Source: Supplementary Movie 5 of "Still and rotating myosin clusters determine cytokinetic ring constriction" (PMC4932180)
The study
The authors place dividing mammalian and fission yeast cells upright in microfabricated cavities, so that the whole actin and myosin ring lies in one focal plane, and film its organization and dynamics during cytokinesis.

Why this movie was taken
It is part of the description of fission yeast (Schizosaccharomyces pombe) rings without drug treatment. Two different cells are shown side by side, each seen with its ring face-on. The only marker is Rlc1-mCherry, a myosin light chain, shown in grey: brighter means more myosin. Arrowheads were added by the authors to point at myosin signal extending out from the ring, which they call arms. Letters at the lower left of each panel are the authors' labels. Filmed at 27 °C. The clock (mm:ss) runs from 00:00 to 02:16 over 18 frames, about 8 s apart if evenly spaced; whether 00:00 is the onset of constriction is not stated. Scale bars 2 µm; the two panels are at different magnifications.

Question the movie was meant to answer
How does the myosin signal in and around the ring behave over time in each cell?

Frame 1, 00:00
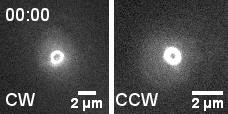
A fission yeast cell divides with a ring of formin-nucleated actin filaments, crosslinkers and two type II myosins, Myo2 and Myp2, held against the plasma membrane. From other work, myosin pulling on actin puts the ring under tension while glucan synthases build the septum behind it. Ingrowth against turgor probably depends largely on that wall synthesis, with the ring guiding it [PMC7710916]. Rlc1 is the light chain of both myosins, so Rlc1-mCherry reports where myosin is, but not actin, membrane or septum. Seen face-on, the ring can reveal whether myosin is uniform, clustered or moving around the circumference, and whether any extends off it as arms. The labels CW and CCW presumably mean clockwise and counter-clockwise, suggesting that direction of motion is at issue.

Both cells are already late in constriction: the rings measure roughly 1.5 and 1.2 µm across their outer edges, against the 3–4 µm typical of a newly assembled ring. Myosin is concentrated in a closed annulus around a small opening, within a faint halo about as wide as a cell, probably cytoplasmic and out-of-focus Rlc1. The CCW ring already has a very faint, short myosin spur on one side, which may be the start of an arm; the CW ring only bulges slightly on one side. The ring signal is saturated, so clusters within it would be hidden, and one frame cannot show rotation.

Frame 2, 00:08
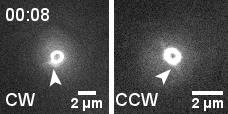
In the cell labelled CW, some myosin now extends off the ring. A faint Rlc1 spur, roughly half a micrometre long, leaves the outer edge just to one side of the arrowhead, where only diffuse haze was seen 8 s earlier. Because myosin binds actin, the spur is probably a short actin bundle carrying myosin, either peeling loose from the ring or being drawn into it from the surrounding cortex. One frame cannot separate these, and a brief focus change or noise could also make so weak a feature.

In the CCW cell the short spur seen at the start is still present at the same place, just beside the arrowhead, but no brighter. A second, equally weak extension of myosin stands out on nearly the opposite side of this ring. Either could be an arm whose bundle carries little myosin or lies mostly out of focus.

Neither ring has visibly narrowed. That fits known fission yeast constriction, about 0.1 µm of diameter per minute, so 8 s should change little. If arms are real, myosin is rearranging faster than the ring closes. Rotation cannot yet be judged.

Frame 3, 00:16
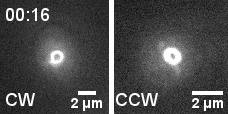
In the CCW cell, the faint myosin arm lengthens and brightens. Its Rlc1 streak now reaches about 0.6 µm from the ring's outer edge, at the same site as the short spur of the previous two frames, so this is one arm becoming better filled with myosin or better focused rather than a new one. The weaker patch on the opposite side brightens too and stands slightly off the ring; it could be a second arm or uneven haze.

In the CW cell, the spur has shortened to a small corner on the same side of the ring. Myosin walking along an actin bundle anchored in the ring could reel it in like this, and a half-micrometre loss in 8 s is plausible for such sliding. Disassembly of the bundle, or its tilting out of focus, would look the same.

Both rings stay closed and any change in diameter is too small to judge, so gaining or losing an arm does not visibly disrupt them. No arm has yet shifted around the ring by more than the uncertainty, so there is no direction of motion to report.

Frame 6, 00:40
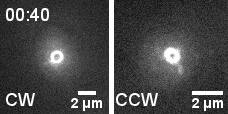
In the CCW cell, one myosin arm has now persisted on the same side of the ring for about 40 s. Its Rlc1 dimmed, gathered into a small patch roughly 0.7 µm outside the ring, then formed a brighter streak reaching almost to the ring's edge. The changing signal could mean myosin is clustering on an actin bundle, perhaps being pulled inward, or that the bundle is tilting into focus. The arm's base has shifted about 10–15° counter-clockwise. The weak patch opposite is dimmer but has moved about 20° in the same sense, which is what a turning ring would do to both; the shifts are still too small and the patch too faint to establish rotation.

This ring's opening is smaller, its outline rounder and its outer diameter down by roughly 0.1 µm, so it is probably constricting, although saturation and slight dimming make the amount uncertain.

The CW cell keeps a myosin corner at the same site, with a faint spur outside it again and no clear rotation or narrowing. The shortening I noted at 00:16 therefore did not lead to lasting loss of the spur, which weakens the idea of simple reeling-in.

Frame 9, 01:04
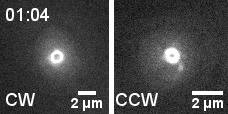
In the CCW cell, the myosin on the arm is gathering and moving slowly toward the ring. Its Rlc1 streak compacts into a brighter patch whose outer end retreats about 0.2 µm, while its centre moves in by roughly 0.1 µm. This gradual approach, on an arm now followed for about a minute, favours a bundle being drawn in by ring myosin, or myosin walking along it, over random focus changes. Shortening of the bundle from its outer end remains possible. The arm's base is now about 20° counter-clockwise of where it started, matching the label, whereas its outer part has hardly moved. The weak patch on the opposite side reappears at 00:48, then is lost.

In the CW cell, the corner of myosin shrinks to a faint bulge that lies roughly 25° clockwise of its site at 00:40. It is seen at intermediate positions on the way, so myosin at this edge is probably travelling clockwise with the ring; a succession of weak new arms is the alternative.

The CCW ring is now about 0.15 µm narrower than at the start and its opening continues to fill in, as expected of a constricting ring near closure. The CW ring does not measurably narrow.

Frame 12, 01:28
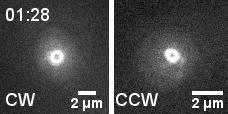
In the CCW cell, arm myosin has probably moved closer to the ring and around it counter-clockwise. The Rlc1 patch holds its distance at first, then blurs into a weak streak, and a compact patch reappears almost touching the ring, about 25–30° counter-clockwise of where it was. If it is the same patch, it covered roughly 0.4 µm in 24 s, or about 1 µm per minute. The step continues the earlier slow counter-clockwise drift of the arm's base, which strengthens the case for directed motion, but the dim phase breaks the track, and a fresh cluster on the same bundle could mimic the sudden part of it. Fainter myosin remains farther out at the old site, so the arm is probably not fully absorbed.

In the CW cell, the faint bulge becomes a short spur, brightens into a bead against the ring's edge by 01:20, and is no longer distinct 8 s later. That sequence fits myosin being gathered into the ring, though detachment or defocus is possible. The spur creeps only a few degrees clockwise here, but since 00:16 myosin at this edge has advanced about 30° clockwise, so the movement is slow and directed rather than absent.

The CCW ring goes on narrowing, by nearly 0.1 µm in these 24 s, and looks slightly oval toward its arm, perhaps from myosin joining there. The CW ring keeps its size.

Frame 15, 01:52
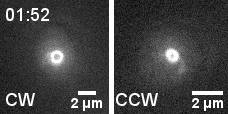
In the CCW cell, the arm outlasts the patch that neared the ring. That patch dims within 8 s but a weak trace of myosin stays beside the ring at about the same advanced position, and the ring remains slightly oval, so complete merging is not shown. The arm then brightens gradually, and by 01:52 Rlc1 marks a thin, curved streak from the ring to a patch about 0.6 µm outside, near the old, more clockwise site. The actin bundle probably persists while myosin on it is replenished, or it has tilted back into focus. Because this arm bends, with its base ahead of its outer part, the jump to the patch at 01:28 may have been partly travel along the bundle, so 1 µm per minute should not be read as the speed of the ring. The base itself has still advanced, some 35° counter-clockwise since the start.

In the CW cell, a short spur returns at 01:36 and fades to a weak bulge. Such recurrence suggests repeated myosin loading, or focus flicker, and weakens my idea that the 01:20 bead completed the arm's incorporation. The site is not fixed: its ring-side signal moves on clockwise by a further 15–20° during these 24 s, although it is faint at the end.

The CCW ring narrows a little more, to about 0.9 µm; the CW ring does not visibly change.

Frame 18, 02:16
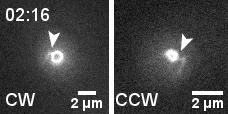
In the CCW cell, the ring-side part of the arm leads counter-clockwise while its outer part stays behind. Its Rlc1 patch barely moves by 02:00 and blurs into a weak streak by 02:08. In the last 8 s it sharpens into a hook whose bright inner end lies about 0.3 µm from the ring, some 10–15° counter-clockwise of the arm's base at 01:52, with a tail nearly 1 µm long trailing clockwise. Since the start the base has moved almost 50° counter-clockwise, at about 20° per minute, whereas myosin farther out has stayed within roughly 10° of one site. An actin bundle dragged at its base by a moving ring, with its outer end held on the membrane or septum side, would look like this. Myosin sliding along a curved bundle, or the bundle tilting into focus, remains possible.

In the CW cell, the spur brightens again at 02:00, slightly back from its last faint position, then becomes a corner by 02:16 that lies farther clockwise. Despite such flicker, this myosin has travelled about 55° clockwise since 00:08, at 25–30° per minute, so both cells move as labelled.

The CCW ring is now 0.8–0.9 µm across, against 1.2 µm at the start, and its opening is nearly filled. Its narrowing was steady and exceeds what the modest dimming could produce. The CW ring has changed by 0.1 µm at most. Arms thus flicker within seconds, while closure and travel around the ring take minutes.

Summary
A fission yeast cell divides with a ring of actin filaments and type II myosins, Myo2 and Myp2. From other work, myosin tenses the actin while septum growth drives much of the ingrowth against turgor [PMC7710916]. Both rings start late in constriction, about 1.5 µm (CW) and 1.2 µm (CCW) across, and stay closed.

Myosin extends outward as arms, probably along actin bundles. In the CCW cell a faint spur is present from the start and lengthens by 00:16. Its myosin gathers into a patch (01:04), lies nearer the ring by 01:28, then re-forms as a longer streak (01:52). By 02:16 the arm is a hook with its inner end displaced counter-clockwise and its tail trailing. A second, fainter patch on the opposite side drifts about 20° the same way before it is lost after 00:48. In the CW cell a spur (00:08) shortens to a corner (00:16), then becomes a bulge (01:04), a bead (01:20) and another corner (02:16), each farther clockwise.

The CCW ring narrows steadily to 0.8–0.9 µm, roughly 0.15 µm of diameter per minute, and its opening almost closes. The CW ring barely changes.

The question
Most of the myosin stays in a closed ring, while weak arms brighten and fade within seconds and travel around the ring over minutes.

The direction is consistent. The CCW arm's base moves almost 50° counter-clockwise at about 20° per minute, and the CW site moves about 55° clockwise at 25–30° per minute. That is roughly 0.2 and 0.3–0.4 µm per minute along the ring's edge. The trend builds up through most frames, with jitter, and the uneven halo around the CW ring does not turn with it, so it is not the whole cell or image rotating. Both match their labels.

Because the arms are weak and fade at times, successive arms could still mimic travel. Saturation hides clusters inside the rings, so I cannot show that the whole ring rotates. Inward incorporation is suggested (01:04–01:28) but not proven.

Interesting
1. The arms travel in opposite directions in the two cells. Ring motion may lack a fixed handedness, or the cells may be viewed from opposite sides. I am confident of the directions and unsure of the cause. Many cells of known orientation, imaged faster and unsaturated, with photobleached marks on the ring, would test this.

2. The CCW arm's base advances while its outer part stays near one site, so the arm bends. A moving ring may drag a bundle whose outer part is held on the membrane beside the septum; myosin sliding along a curved bundle is an alternative. Confidence is moderate for the bending and low for its cause. Imaging actin, membrane and septum together in z-stacks, then cutting the arm with a laser, would separate these.

3. Travel does not seem to require fast narrowing: the CW arm moves at least as fast around its ring as the CCW arm, while the CW ring hardly closes. Motion along the ring and closure may be partly independent, or the two rings may differ in stage. Confidence is low with two cells. Measuring both rates in many unsaturated rings would test it.

4. Arm signal fades and returns while the ring stays closed. Bundles may outlast their myosin and be reloaded, or flicker in and out of focus. Confidence is low. Simultaneous actin and myosin imaging would test it, and tagging Myo2 and Myp2 separately would show which one loads.

